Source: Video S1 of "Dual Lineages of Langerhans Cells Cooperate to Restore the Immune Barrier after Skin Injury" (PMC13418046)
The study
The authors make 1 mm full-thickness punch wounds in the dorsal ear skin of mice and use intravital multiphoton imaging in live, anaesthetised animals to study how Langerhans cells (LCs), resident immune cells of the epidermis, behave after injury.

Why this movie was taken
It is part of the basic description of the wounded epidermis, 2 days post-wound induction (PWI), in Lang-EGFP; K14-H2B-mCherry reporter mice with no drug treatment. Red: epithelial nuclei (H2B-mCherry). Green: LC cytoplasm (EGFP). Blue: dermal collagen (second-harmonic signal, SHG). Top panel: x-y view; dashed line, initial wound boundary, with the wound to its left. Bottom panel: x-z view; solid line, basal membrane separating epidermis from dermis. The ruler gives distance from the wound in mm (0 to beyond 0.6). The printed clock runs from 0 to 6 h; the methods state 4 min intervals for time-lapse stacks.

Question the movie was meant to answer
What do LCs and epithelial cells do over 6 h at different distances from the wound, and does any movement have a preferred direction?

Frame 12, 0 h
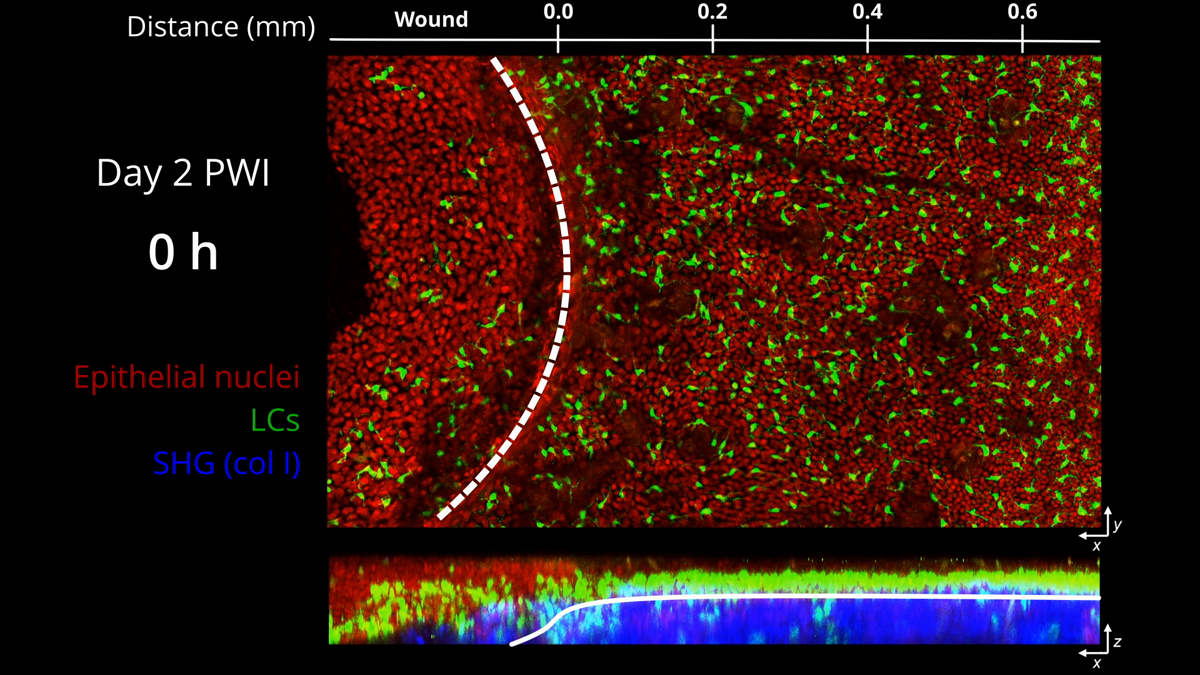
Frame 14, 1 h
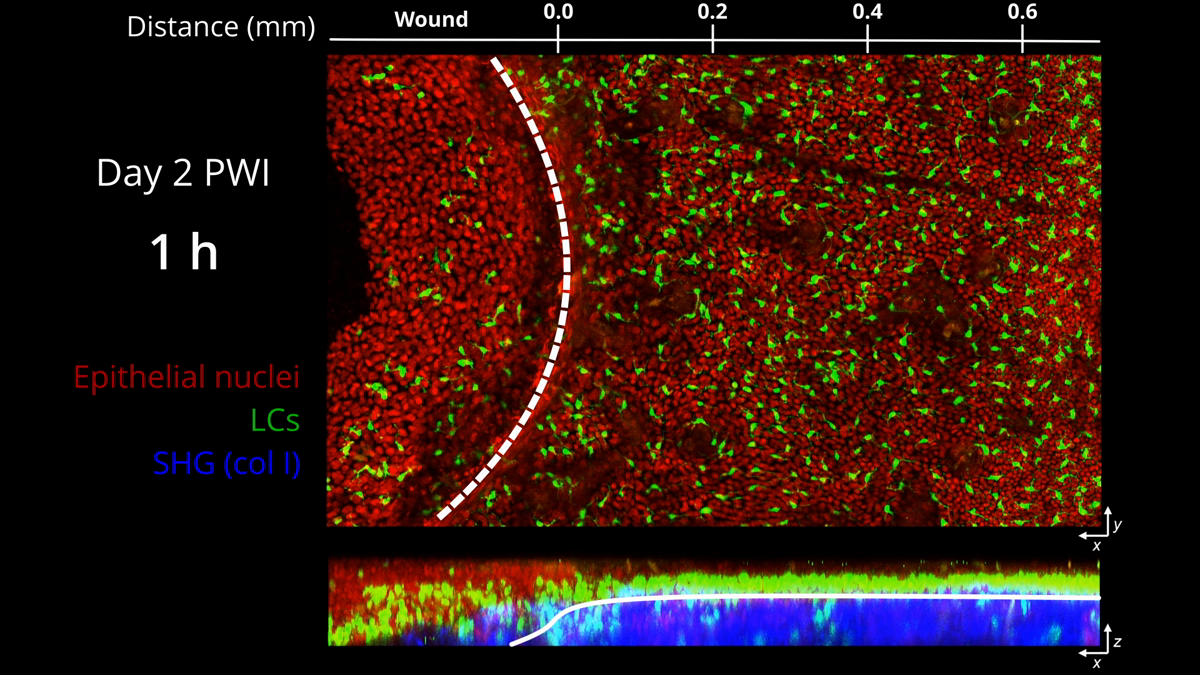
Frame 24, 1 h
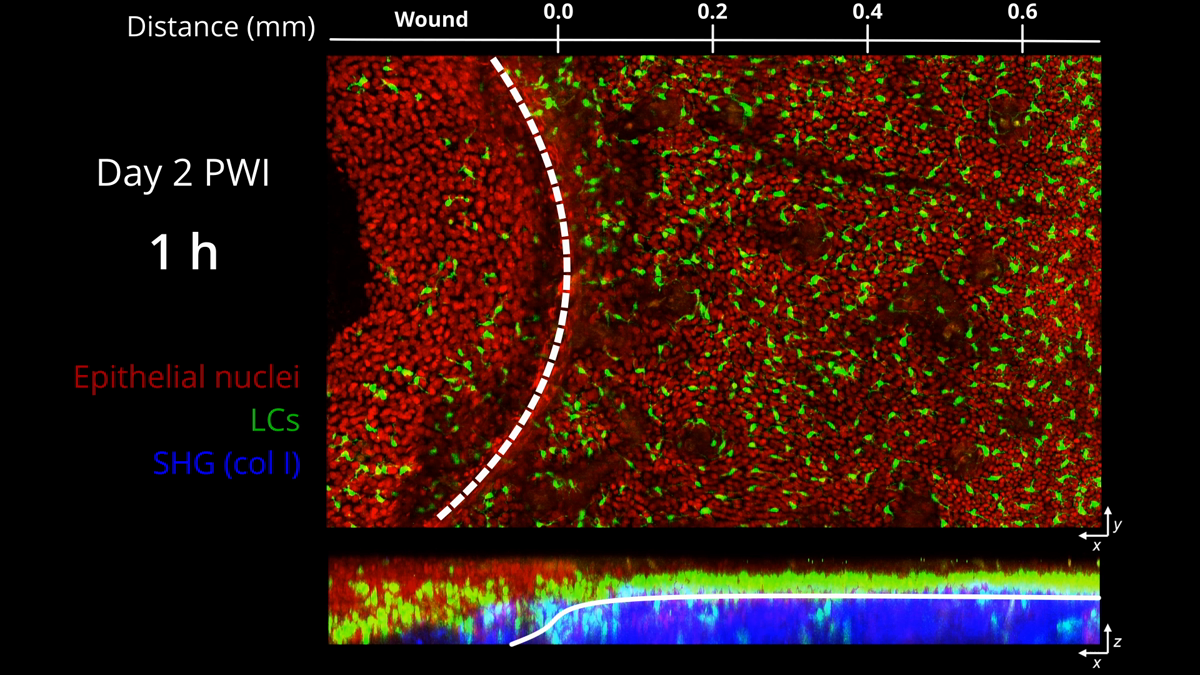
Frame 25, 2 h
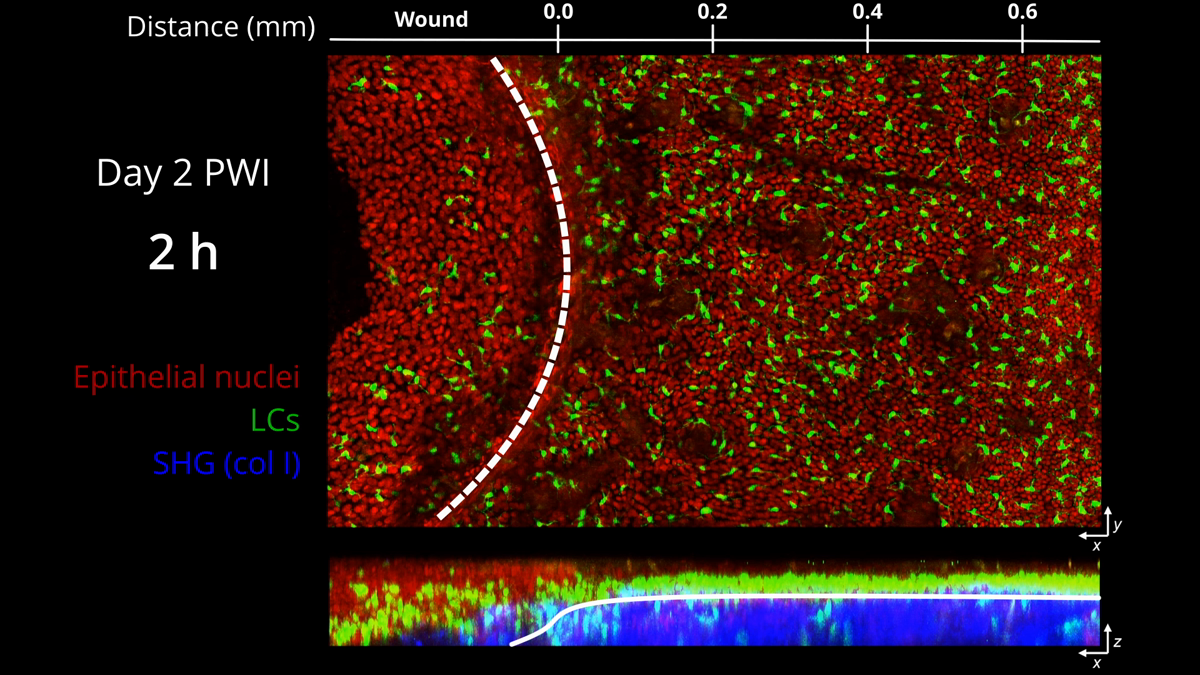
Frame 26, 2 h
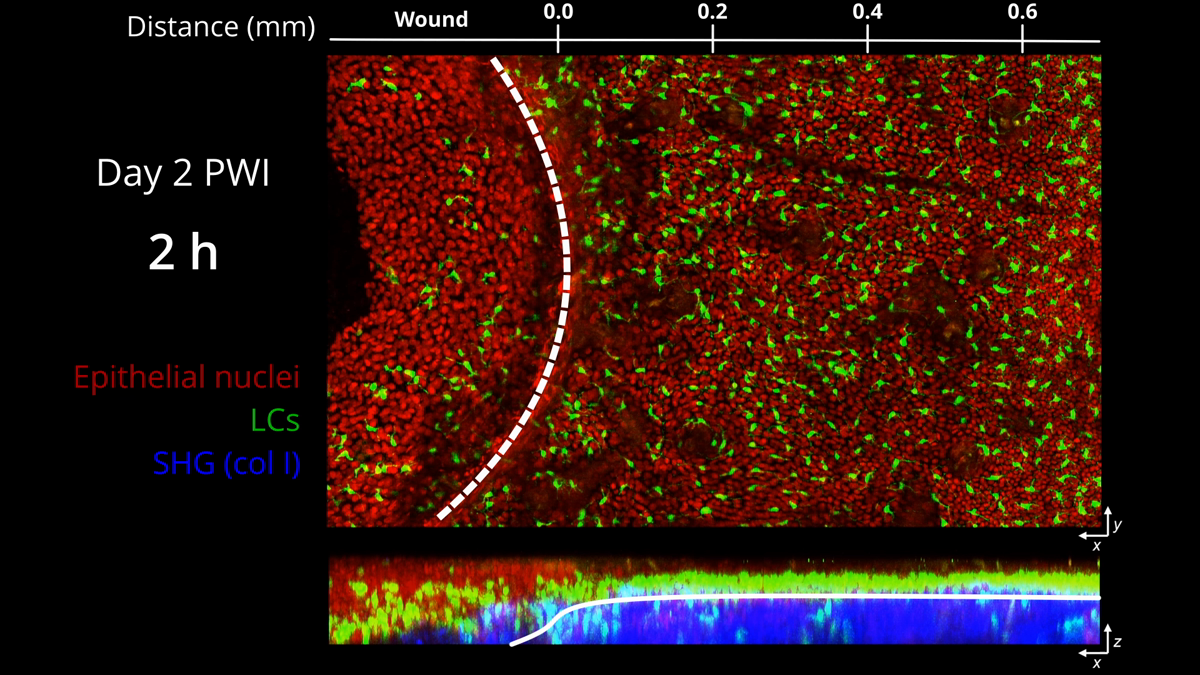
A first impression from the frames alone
LCs slip among moving keratinocytes without outrunning them on average. Over about 2 h, LCs shifted about 10 µm relative to nearby nuclei, while nuclei shifted about 3 µm relative to each other. Yet the mean inward advance is the same for both. This looks like weakly directed LC crawling added to carriage, not chemotaxis toward the gap. Loosened E-cadherin contacts in migrating epithelium could allow it, but adhesion is not imaged here.

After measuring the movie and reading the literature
Skin immune cells drift independently of neighbouring cells
In healing mouse ear skin, most resident immune cells near the wound crawl irregularly among the advancing skin cells, and after subtracting the skin's own movement they showed no clear overall lead toward the gap in one recording and lagged on average in four others.

First, what could not be tested: whether LCs and nuclei compared here lie at the same depth, and whether adhesion changes. The x-y panel is flattened and adhesion is not imaged.

When epidermis closes a wound it moves as a sheet, and Langerhans cells sit inside it. Are they carried, do they crawl, or are they drawn to the gap?

In this movie most of them crawl. I subtracted from each LC the median motion of nearby nuclei. Over two hours on the wound side, LCs shift a median 7.3 µm against their neighbours and nuclei 2.0 µm against theirs. Of 59 LC tracks, 39 slip beyond the 95th percentile of nuclei and 20 do not; far away only 7 of 97 do. Strict tracking changes little, the slip persists for about an hour, and neighbouring LCs diverge visibly. It repeats in four of four fields of two other movies, there clear for a third to a half of LCs.

The second half, equal mean advance, is weaker. Pooled, 31 of 59 LCs are ahead of their nuclei and 28 behind, a mean lead of 0.7±1.0 µm along x or 1.4±1.0 radially. But this joins unlike zones: in the interior 12 of 35 are ahead, in the outer rim 26 of 32. The rim result goes against the claim; much of it comes from slow, dim reference nuclei, though not certainly all. Outside the wound in the other movies most LCs lag: 164 of 192, 142 of 176, 102 of 154 and 95 of 150. The main movie outside its line shows little lag. So 'same for both' holds in neither form generally.

Depth cannot easily create the slip, because LCs within one depth band still scatter, but it can bias the means.

The source paper already states that LC movement is irregular and independent of neighbouring LCs and epithelial cells, and that entry needs Rac1 in LCs. It infers direction from uncorrected x displacement. Its main figures could not be opened; in text, legends and supplementary pages I found no sheet-subtracted LC motion. A zero or negative mean residual does not disprove chemotaxis: CXCR2 inhibition is reported to remove direction without a significant epithelial change. Slightly lower Cdh1 RNA in activated LCs is only compatible with the adhesion idea.

Conclusion: the slip is real and already published in words. What is left is a caution for these five fields: carriage may supply part of the apparent inward advance, to be tested by depth-matched subtraction across all animals.

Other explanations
1. Depth mixing. Against it as source of the slip: LCs in one narrow depth band of the x-z panel still spread by ~6 µm per 2 h in x (n=12, s.e. 1.77), and adjacent LCs diverge. For it as bias of the means: red texture is nearly still at the top and moves more deeper down (unvalidated); LCs sit mostly near the basement membrane in far skin but spread in height in the wound (Fig S5). Sole cause of slip 0.1; material bias of means 0.4.
2. Tracking swaps or shape change: far LCs and strict linking argue against. 0.03.
3. Real net lead toward the gap: supported in the rim (26 of 32 LCs), opposed in the interior (12 of 35); rim reference partly slow dim nuclei. Real rim effect 0.25.
4. Passive carriage only: excluded for the 39 of 59 LCs beyond the nuclear range; not excluded for the other 20. As a full account, below 0.05.
5. Repeated frames or drift: removed or at most 0.4 px. Negligible.

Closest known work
Nearest: PMC13418046 (source, opened): same slip in words, active motility by LC-Rac1 loss. Left as new: only the numbers after local subtraction, including the mean lag outside the wound, which sits awkwardly with direction claimed from absolute x.
PMC12516128 (opened in part): zebrafish LCs migrate to scratch wounds in a 3 h explant; microtubule drugs alter this while closure is unchanged; no local keratinocyte subtraction in the passages read.
PMC12154774 (opened in part): mouse ear punch wounds, LCs gather within 75 µm of the edge by 24 h, needing C3; positions, not relative motion.
PMC7723264 (abstract only): independently migrating keratinocytes in scratch wounds; no LCs in the abstract.
PMC10848275: not in the open collection.

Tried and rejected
First radial analysis discarded: circle fit took in the x-z solid line, redone in a check. Two batch runs returned nothing, rerun as checks. Red-texture velocity by depth reads well below nuclear tracking, so only a hint of depth shear. Static autofluorescent spots as cause of the lag: rejected by keeping bright, low-red LCs. Slow dim nuclei as cause of the lag: no, the lag holds against every brightness third. Epi-Rac1 KO as a no-carriage test is weak in the posted field: nuclei still move 0.9-1.1 µm against 1.2-1.7 in control. A possible share of the danirixin effect due to the slower sheet in that field (1.9 vs 4.9 µm) is one animal per arm; the paper finds no significant epithelial change.

